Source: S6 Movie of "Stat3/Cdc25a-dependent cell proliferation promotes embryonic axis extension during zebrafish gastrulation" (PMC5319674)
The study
The authors make zebrafish stat3 mutants with TALENs and test what maternal and zygotic Stat3 do in the early embryo, including in cell division, cell shape and gastrulation movements.

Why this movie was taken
It illustrates how single cells were followed through several divisions after the mid-blastula transition. The whole embryo was injected at the 1-cell stage with H2B-RFP RNA (nuclei and chromosomes, red). At the 8-cell stage one blastomere received membrane Cherry (control clone, red membranes) and an adjacent one membrane EGFP (green membranes), with or without stat3-FLAG or cdc25a RNA. This file is centred on the mEGFP clone. The caption does not give the genotype or say whether extra RNA was added. Live spinning disk confocal, 40x objective; one z plane from a 100 µm stack is shown per time point. The methods give 2 min intervals for these movies; there is no printed clock or scale bar. Single panel, 151 frames.

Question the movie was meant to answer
When do the cells of the labelled clone divide, and how long does each division cycle last?

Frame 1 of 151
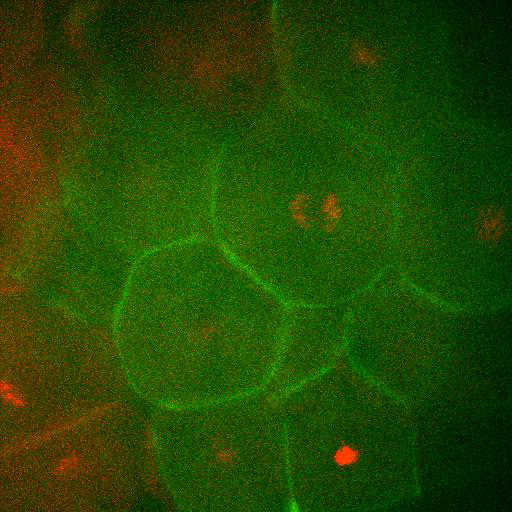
This is the blastoderm of an early zebrafish embryo, where large, yolk-poor blastomeres divide using maternally supplied proteins and mRNAs. Early cleavages are fast and nearly synchronous, alternating S phase and mitosis with almost no gap phases and no growth. Around the mid-blastula transition, cycles lengthen and lose synchrony as the zygotic genome turns on. Cdc25a removes inhibitory phosphates from Cdks, so its supply helps set cycle length. The study asks whether Stat3 also affects this timing, and about 5 h of filming should allow successive divisions to be followed, although this clone's genotype and any added RNA are not stated.

The mEGFP clone now consists of large, rounded to polygonal cells in close contact, bordered on one side by the mCherry control clone. Its cells are already out of step. One large cell holds two facing H2B-RFP masses inside a single outline with no furrow, probably sister chromatids separating in anaphase or early telophase, though a lobed nucleus is possible. A cell farther down the clone has a compact, intense mass, probably condensed mitotic chromatin. Others show only faint, diffuse H2B, consistent with interphase or with nuclei mostly outside this plane.

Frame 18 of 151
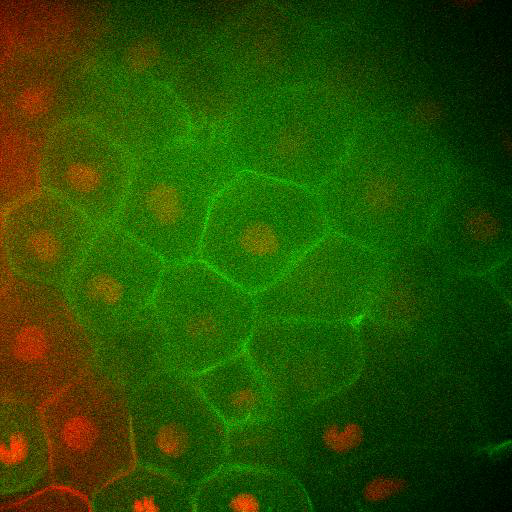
The clone has gone through another cleavage cycle, with its blastomeres replicating and dividing without growing in between. The first large cell's two H2B masses were soon in separate compartments with new membrane between them, which confirms anaphase over a lobed nucleus. Both daughters can be followed: their nuclei rounded and swelled, as expected when chromatin decondenses for S phase, then condensed and reached anaphase about 20 and 22 min after their mother did. The sisters therefore stayed within about 2 min of each other. Their cycle is already longer than the roughly 16 min cleavage cycles measured in other zebrafish embryos [PMC4351100], which fits a clone starting to slow, although temperature could contribute.

Neighbours, including an mCherry control cell, condensed chromatin at about the same time, so timing is similar but staggered by minutes, probably because Cdk1 switches on separately in each cell. Most nuclei are now round and diffuse again, in visibly smaller cells, which suggests a rising nucleus-to-cytoplasm ratio. Toward the lower margin, some nuclei are brighter, notched or clumped, either just leaving mitosis or preparing to enter it.

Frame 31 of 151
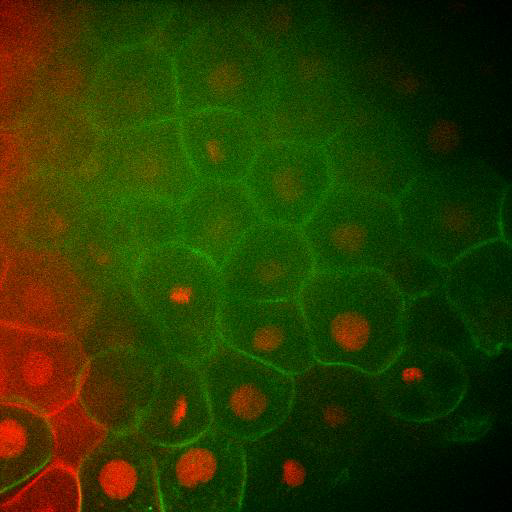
The clone is now passing through another round of mitosis, and its cells are spreading further apart in time. A central clone cell went from a diffuse nucleus to anaphase in about 6 min, and new membrane separated its daughters about 4 min later. It is a daughter of the cell that split at frame 12, so this cycle took about 26 min against 22 min for the one before. Nearby mCherry cells condensed in the same period. The mEGFP cell at the clone border followed, passing from a smooth nucleus through thread-like chromatin to two separated chromosome groups within about 8 min; new membrane already divides it, and one daughter holds a compact bar. Another mEGFP cell just inside it also holds a compact bar, either a metaphase plate or a single anaphase set. Both rounded up, probably through mitotic cortical tension. Condensation this brief suggests abrupt Cdk1 activation.

The notched nuclei in the earlier note were leaving mitosis: they became round and larger, probably as separate chromosome compartments (karyomeres) fused. Two lower-margin cells emerging from mitosis at frame 18 still have large, uncondensed nuclei about 26 min later. Interphase is therefore lengthening in some cells, as expected around the mid-blastula transition, probably through longer S phase. Stat3's part cannot be judged here.

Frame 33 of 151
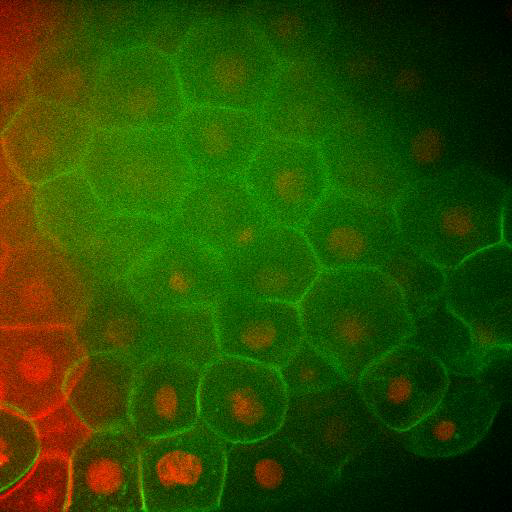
Mitotic exit and entry are now running side by side in neighbouring cells. The two mEGFP cells near the clone border are finishing division within 4 min. In the border cell's inner daughter, the compact bar has widened into a smooth oval as the separated chromosomes decondense, while its sister against the mCherry clone has a dim nucleus mostly outside this plane. In the other cell, a small rounded nucleus now sits above new membrane crossing the former cell, as expected after cytokinesis, so its bar was probably a separated set too. At the clone's far edge, a clumped chromatin mass has become a round nucleus, and an adjoining cell with a similar small nucleus is probably its sister. Falling Cdk1 activity probably drives this decondensation.

At the lower margin, one late nucleus has turned coarse and patchy, suggesting prophase about 30 min after its last mitotic exit. A nearby rounded mEGFP cell looks similar, and an mCherry neighbour shows clumped H2B. The longer interphase therefore appears to be a delay, not an arrest.

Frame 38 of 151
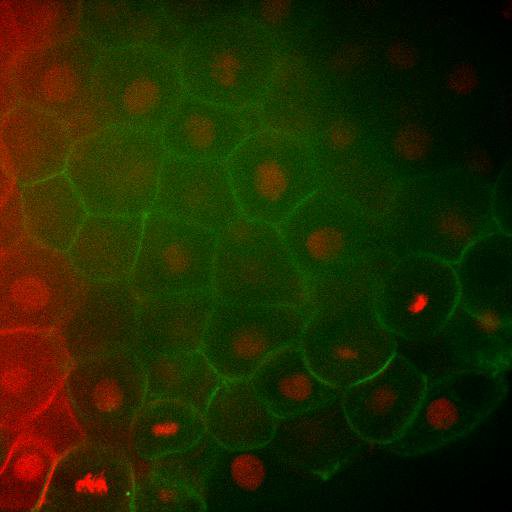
The lower-margin cells with the delayed nuclei are now dividing, so their longer interphase was a postponed mitosis. The patchy nucleus seen earlier condensed within 2 min and was separating into two chromosome groups about 4 min later. By 8 min its daughters lay in two smaller cells, a deeper one holding a compact chromatin bar and one at the embryo surface. This cell can be traced back to an anaphase at about frame 16, so its cycle took 40–42 min, roughly 36 of them after mitotic exit, against 22 and then 26 min in the central cells. Its neighbour, emerging from mitosis at a similar time, condensed only 6–8 min later and now holds a ragged, probably prometaphase plate. Mitosis itself stays fast, so the extra time and the spread arise mainly in interphase, probably in S phase or in Cdk1 activation.

The rounded mEGFP cell also divided, while a far-side cell rounded up around a dense bar. Post-mitotic nuclei swelled. The mCherry neighbour's clumped H2B became a round nucleus, so it was leaving mitosis, not entering it.

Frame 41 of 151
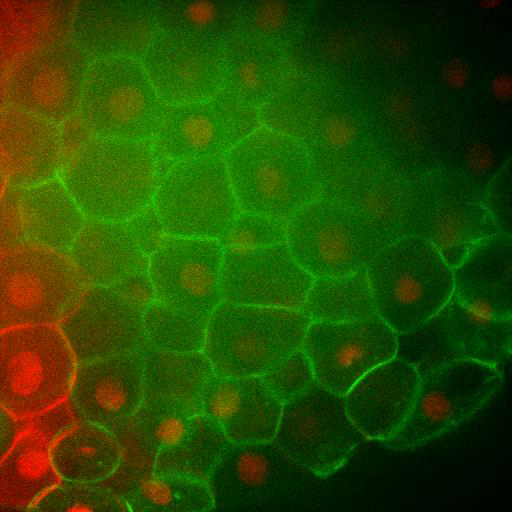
The second delayed margin cell has now divided, so the two late neighbours entered anaphase about 8 min apart. Its ragged chromosome plate persisted for 2 min, then split into two groups, and 2 min later the daughters had separate outlines, the upper one with a small chromatin bar. If followed correctly, this cell took about 44 min from mitotic exit to anaphase, against roughly 36 min for its neighbour. The separation itself was quick, which again suggests that the delay arose before mitosis.

Elsewhere, divided cells are rebuilding interphase nuclei. The earlier neighbour's compact bar became a smooth, round nucleus within about 4 min, and the far-side cell's dense bar did the same, so it was probably a separated chromosome set with its sister out of plane. The next cell inward has a lobed nucleus, probably karyomeres fusing. Most central cells remain in interphase. Their overall mEGFP brightening is too abrupt to read as protein accumulation.

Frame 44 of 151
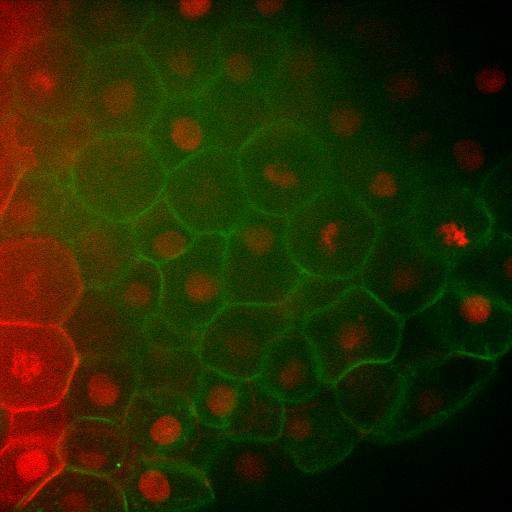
The next mitotic wave has reached the central clone cells that were in interphase. Two adjacent mEGFP cells went from smooth, swollen nuclei to compact chromatin within about 4–6 min, one now holding an irregular plate and the other a shorter, elongated mass. Both lost their polygonal corners, as expected if cortical tension rises when Cdk1 activates. Near the far margin, another cell shows ragged, tightly condensed chromosomes, probably in prometaphase. Two mCherry control cells condensed at about the same time, the lower one 2 min ahead; its clumps have since opened into a rosette, probably chromosomes on a spindle seen end-on. So the control clone enters mitosis in the same window.

The small chromatin bar in the late margin cell's daughter has become a faint round nucleus, so that cell is back in interphase while others are just entering mitosis. This extends the asynchrony. The earlier mEGFP brightening has abruptly reversed, supporting an imaging cause.

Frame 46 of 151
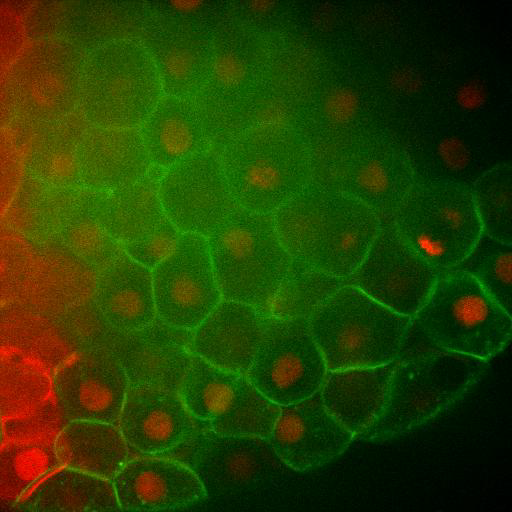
Two cells of the current mitotic wave have crossed into anaphase, so metaphase remains brief even as interphase lengthens. The far-margin mEGFP cell's ragged chromosomes loosened for 2 min and then became two groups, one bright and one fainter, probably because the spindle is tilted through the plane. One of the two central cells did likewise: its irregular plate gave way to two faint masses, and the cell lengthened along the line between them without a visible furrow. Its nucleus can be followed back to a division at about frame 25, so this cycle took about 42 min, well beyond the 26 min of the previous central cycle. APC/C-driven loss of cohesin probably triggers both separations.

The other central cell is lagging, although it arose at the same time, from the frame 25 anaphase. Its elongated chromatin broadened into a mottled, rounded patch without clear separation, perhaps a plate turned toward the viewer or chromosomes still congressing. Cells that condensed almost together can therefore already differ by at least a couple of minutes.

The lower mCherry cell's rosette has left the plane and its outline has changed, so its division cannot be timed here. Most lower clone cells remain in interphase with round nuclei.

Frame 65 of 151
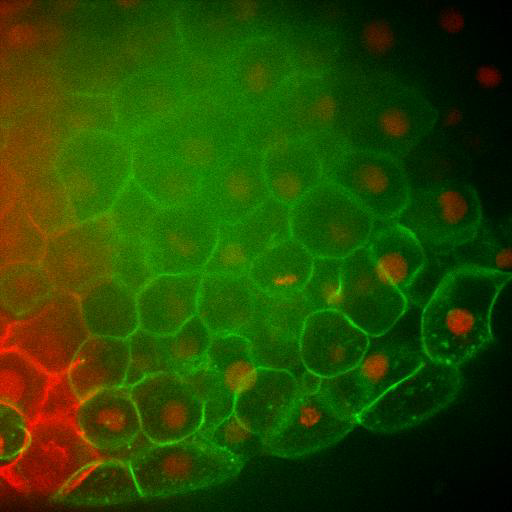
The clone is now losing its shared rhythm: over these 38 min some cells divided while immediate neighbours stayed in interphase. The lagging central cell split 2 min after its neighbour, about 44 min after its own birth, so its line took 22, 26 and then 44 min per cycle. The mEGFP cell against the mCherry border, born at frame 30, kept a smooth nucleus, became mottled and rounded, and about 8 min later was pinching in two, a cycle of about 58 min; its lower daughter is still rebuilding a lobed nucleus, probably from fusing karyomeres. The cell beside it, the deep daughter of the first delayed margin cell, kept a round, uncondensed nucleus throughout and is now about 58 min past that division. Mitosis remains short: a central cell went from scattered condensed chromosomes to a small oval mass in a smaller cell within about 6 min.

That deep daughter's sister, at the lower edge, also stayed in interphase while stretching along the embryo surface, probably as enveloping layer, whose cycles lengthen earlier than deep cells' in other work. An mCherry cell now shows irregular, condensed chromatin after a long interphase, if it is the same cell, so slowing is not confined to the mEGFP clone.

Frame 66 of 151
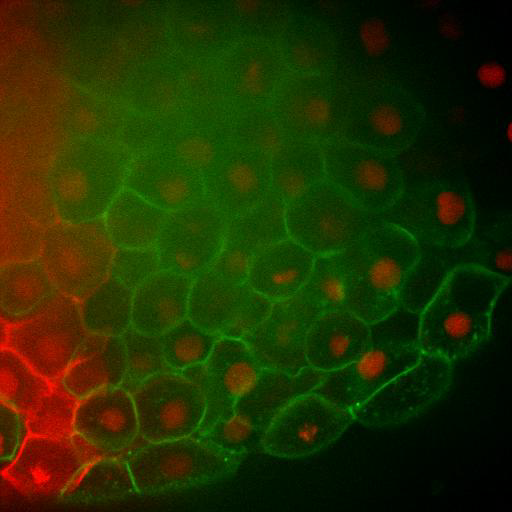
Mitotic entry and exit are again running side by side in the two clones, and most of the surrounding cells stay in interphase. The mCherry cell is advancing through mitosis: its loose, irregular H2B pattern has given way within 2 min to a compact, bright mass about half a cell nearer the embryo surface. This is either the chromosomes gathered on a tilted spindle or, more probably, one separated set whose sister is out of plane. At the clone's lower edge, an mEGFP nucleus has also become more clumped, with gaps between its pieces, probably prometaphase, although karyomeres after division could look similar.

Two other cells are rebuilding nuclei. The central cell's chromatin bar has widened into two lobes, and the lobed daughter nucleus beside the mCherry border is now smoother and rounder, as expected when karyomeres fuse. The round nucleus next to it remains uncondensed, about 60 min after the division that formed it. Deeper cells look sharper mainly because haze and focus changed, so their newly visible borders cannot be counted as divisions.

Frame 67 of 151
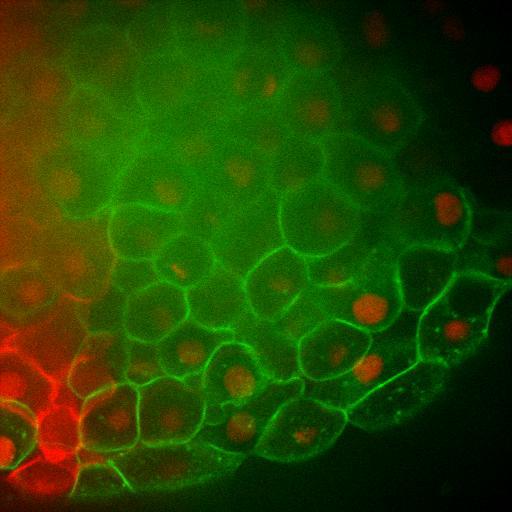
The clone continues its staggered divisions, with two mEGFP cells now at successive steps of chromosome separation. Deeper in the clone, one cell's upright condensed mass has become two parallel chromosome groups within 2 min, as expected at anaphase onset. In a central cell, two faint H2B masses that shared one outline now lie farther apart. The nearer forms a dense bar inside a smaller, round cell, so spindle elongation and cytokinesis probably followed within this interval.

The neighbouring central cell, whose chromatin had two lobes, is returning to interphase: its H2B is fainter and more diffuse, and its outline has gone from round to polygonal, consistent with mitotic cortical tension relaxing.

In the mCherry cell, the bright mass now lies beside a membrane, with a separate-looking compartment below. It may have divided, but no sister set is visible. The lower-edge mEGFP nucleus stays clumped while its cell becomes more angular, which makes mitotic exit more plausible than my prometaphase reading. The round nucleus by the border remains uncondensed.

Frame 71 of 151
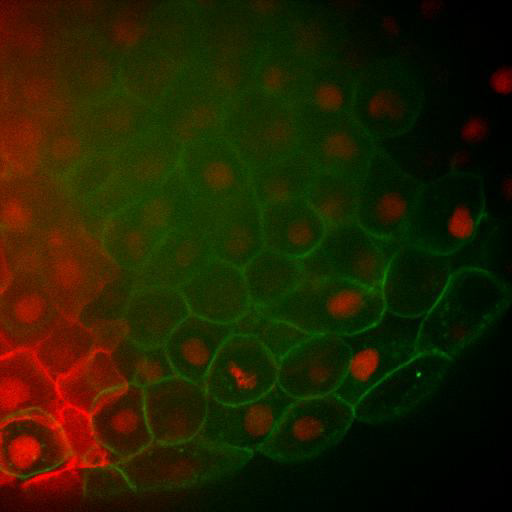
Another margin cell of the mEGFP clone has ended its interphase. Its large, smooth nucleus became irregular, then clumped, and is now a ragged bright mass of condensed chromosomes, all within about 6 min, while the cell rounded up. This is probably prometaphase, so Cdk1 activation still looks abrupt even late in the lengthening cycles. The cell just below kept a smooth nucleus, so contact between neighbours does not synchronise entry.

In the deeper cell, the two chromosome groups moved more than twice as far apart within 2 min, as expected for fast spindle elongation; a small round nucleus now nearby is probably one daughter's. The clumped lower-edge nucleus has become smooth and rounder, which supports mitotic exit.

The mCherry cell's bright mass has left this plane, so its division remains unconfirmed. Along the border, mCherry cells push a wedge over an mEGFP neighbour, probably through protrusion or local cell mixing. The abrupt mEGFP dimming is probably an imaging effect.

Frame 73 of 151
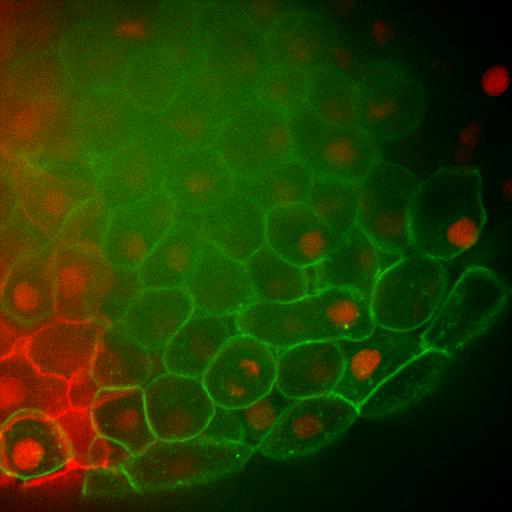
The late margin cell has now entered anaphase, so its delay was in starting mitosis, not in completing it. Its ragged chromosome mass loosened into a patchy cluster for about 2 min, probably chromosomes still settling on the spindle, and then split into two groups. Visible condensation to anaphase thus took less than about 10 min. The cell is still round and unfurrowed, as expected before cytokinesis, while the nucleus just below it remains smooth and uncondensed.

At the clone's far side, a rounded cell's notched H2B mass narrowed into a thin bar, probably a metaphase plate seen edge-on. The notch was therefore probably condensing chromatin. The bar is now a shorter, uneven mass, and separation cannot be confirmed. A deeper nucleus has also flattened into a bar, so mitoses remain scattered.

The mCherry wedge has largely gone and an mEGFP-bordered cell occupies its place, so my protrusion or mixing reading is weakened; overlapping cells and a small focal shift would explain it better.

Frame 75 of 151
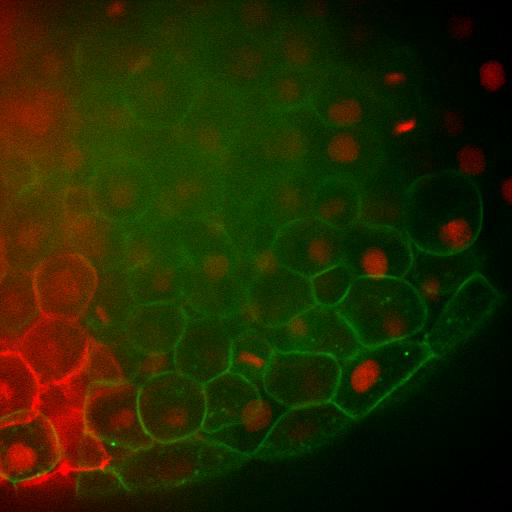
Three mitoses caught in progress have now moved through chromosome separation, while another margin cell is starting its own. The late margin cell completed its division within 2 min of showing two chromosome groups: its single round outline became a lower cell with no nucleus in this plane and a smaller upper one holding a compact chromatin bar. Cytokinesis therefore follows anaphase quickly, and the bar is still condensed 2 min later.

At the far side, the uneven mass stretched back into a bar and then became two well-separated bright bars, so the mass at frame 73 was still a metaphase chromosome set. The deeper bar split 2 min earlier and its halves have since moved nearly twice as far apart, probably by spindle elongation.

The large far-margin cell's smooth nucleus turned angular, then grainy, while its polygonal outline rounded, suggesting prophase. The nucleus beneath the divided cell remains smooth, prolonging its interphase despite these neighbours.

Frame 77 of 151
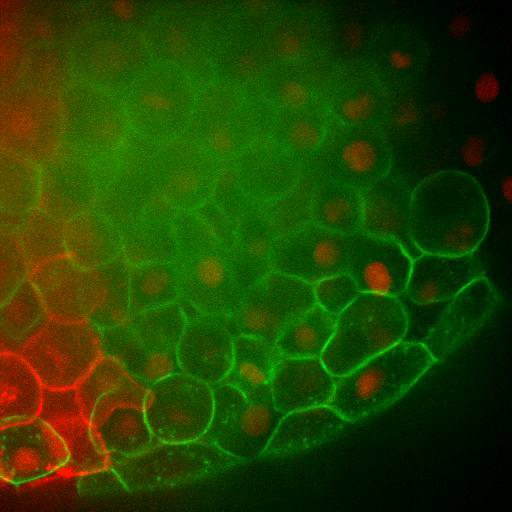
The large far-margin cell is now committed to mitosis, while cells that have just divided are already rebuilding nuclei. Its grainy chromatin contracted within 2 min into an irregular cluster around a dark gap, then left only faint clumps in this plane. That supports the prophase reading and suggests prometaphase, with chromosomes moving out of focus.

The long-waiting mEGFP cell near the mCherry border has at last entered mitosis as well: its round nucleus became a ragged horizontal bar, probably condensed chromosomes, about 80 min after the division that formed it, then faded from this plane before any separation could be seen. This is the longest interphase followed to its end so far. Its sister, stretched along the surface, shows no sign of mitosis.

The late margin cell's upper daughter is leaving mitosis: its chromatin bar has widened into a paler oval within 4 min, as expected when Cdk1 activity falls. At the far side, the chromosome sets first moved farther apart; the upper one is now lobed, probably as karyomeres fuse, while the other has faded or left the plane. The smooth nucleus beneath the late cell remains in interphase. The mCherry wedge has reappeared, curving over mEGFP membrane, so overlapping cells remain its likeliest explanation.

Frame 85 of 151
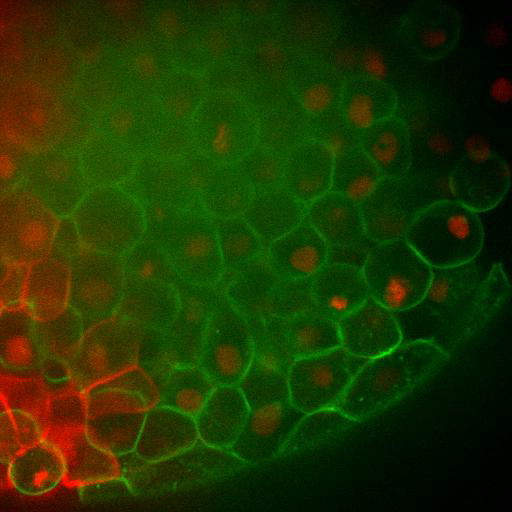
At least five mEGFP cells have divided within these 16 min, while another is only now entering mitosis, so the clone keeps dividing without a common wave. The far-margin cell that was in prometaphase had become two smaller cells within about 6 min; the lower daughter now holds a bright, lobed nucleus, probably as karyomeres fuse. The long-waiting cell near the mCherry border was two cells within about 4 min, so its brief ragged bar was probably a metaphase plate and its cycle took about 82–84 min, roughly twice its mother's 40–42 min. One daughter's compact chromatin became a round nucleus over the next 8–10 min. Farther in, one nucleus formed a sharp plate and was replaced by a smaller cell with compact chromatin about 6 min later, and near the margin another cell's ragged chromosomes split into two sets within 2 min.

An mEGFP cell surrounded by mCherry neighbours passed from a smooth nucleus to ragged chromosomes in about 10 min, rounding as it did. It now appears divided 6 min later, with dense chromatin in the smaller, rounder daughter. Beside the far-margin daughters, a long-smooth nucleus turned patchy within 2 min, suggesting prophase.

The smooth nucleus below the late margin cell remains uncondensed, at least 28 min after that neighbour began condensing. Variation thus still lies mainly in interphase.

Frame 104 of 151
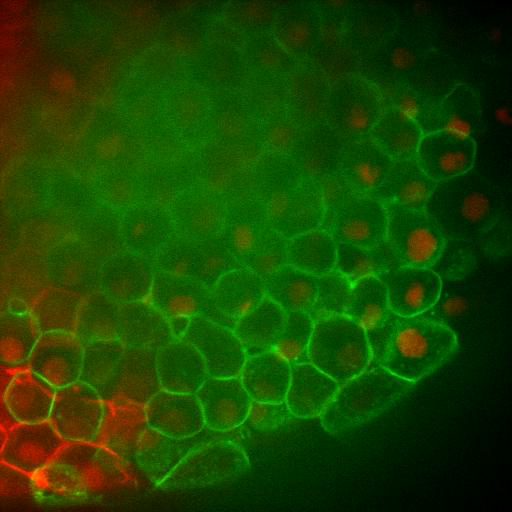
Cells of the two clones are probably intermingling along their border while divisions continue at scattered sites. An mEGFP cell appeared as a wedge among the mCherry cells, widened to a full polygon within about 6 min and kept its place for another 12 min. Real mixing is therefore more plausible than when I favoured overlap and a focal shift, although cells rising through one plane could look similar. The border was not clean to begin with: an mEGFP-outlined surface cell has lain among mCherry cells at the edge of the field since about frame 16. In other zebrafish embryos, deep cells intercalate both toward and away from the surface as epiboly begins [PMC3744077].

Beside the border, a large smooth nucleus became ragged, condensed chromosomes within 6 min, and round nuclei in smaller cells followed within 14 min, probably its daughters. The patchy nucleus from frame 85 broke into ragged, condensed chromosomes within 4 min, and 8–12 min after the patchy stage a smaller round cell with a compact mass had taken its place, so it probably divided. Two far-margin nuclei, by contrast, stayed round and uncondensed for at least 18 min. Most nuclei in this plane are now in interphase, in visibly smaller cells, while flattened surface cells show no mitosis.

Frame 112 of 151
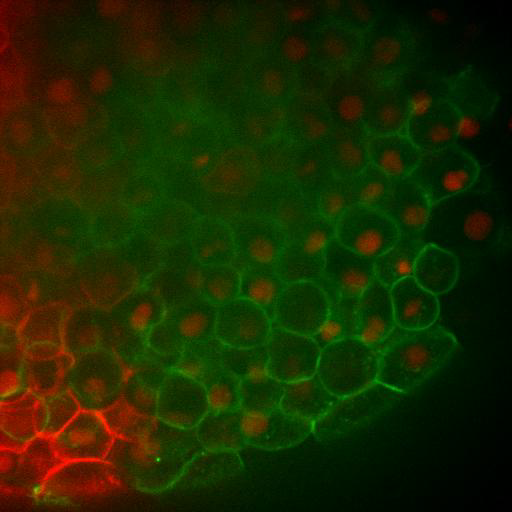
Mitosis continues only in isolated cells, and one of the two far-margin nuclei that had stayed round has now ended its long interphase. Its chromatin turned uneven, then condensed into ragged chromosomes within about 6 min of looking smooth, and next opened into a ring, probably a prometaphase or metaphase rosette seen end-on. Within another 4–6 min, two smaller cells occupied its place, one holding a compact chromatin mass and the other with no nucleus in this plane. Its neighbour in the angular surface cell never condensed, extending that interphase to at least 34 min. Once begun, division therefore remains rapid, while waiting times differ widely.

At the border, mCherry membrane spread between the mEGFP cells, and within about 8–10 min an mCherry cell replaced one of them in this plane. This could be radial intercalation, but many deeper nuclei sharpened too, so a focal or tissue shift may contribute. My earlier case for mixing therefore remains tentative. A nearby nucleus clumped, but its division was not resolved.

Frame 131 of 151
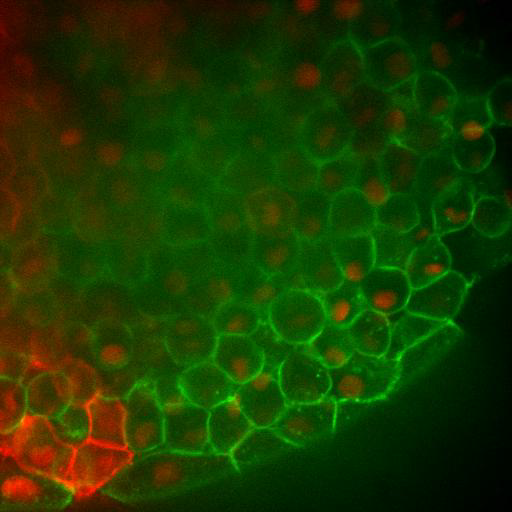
Division is still rapid in scattered cells of the mEGFP clone, and one division has itself set an mEGFP cell among the mCherry cells. A round mEGFP cell at the border condensed its chromosomes, separated them into two sets within about 4 min, and was two cells 2 min later, each with a chromatin bar. One daughter lay in a pocket between mCherry cells and remained wedged there for about 30 min, shrinking in this plane as its membrane brightened. Oriented division beside the border can therefore contribute to mixing, together with any later intercalation, though the cell may also be moving through the plane.

One inner mEGFP cell went from ragged, condensed chromosomes to two bright, separated sets within 6 min, and the sets became small, compact nuclei over the next 6 min. Near the far margin, a large rounded cell was replaced within about 6 min by two smaller cells with lobed or bar-like chromatin, probably its daughters leaving mitosis. An mCherry cell also condensed its chromatin into a bright curved bar, so control cells still divide.

Beneath the wedged cell, a surface mEGFP cell spread into a long, thin profile, probably as enveloping layer, and its nucleus looked round and uncondensed whenever visible.

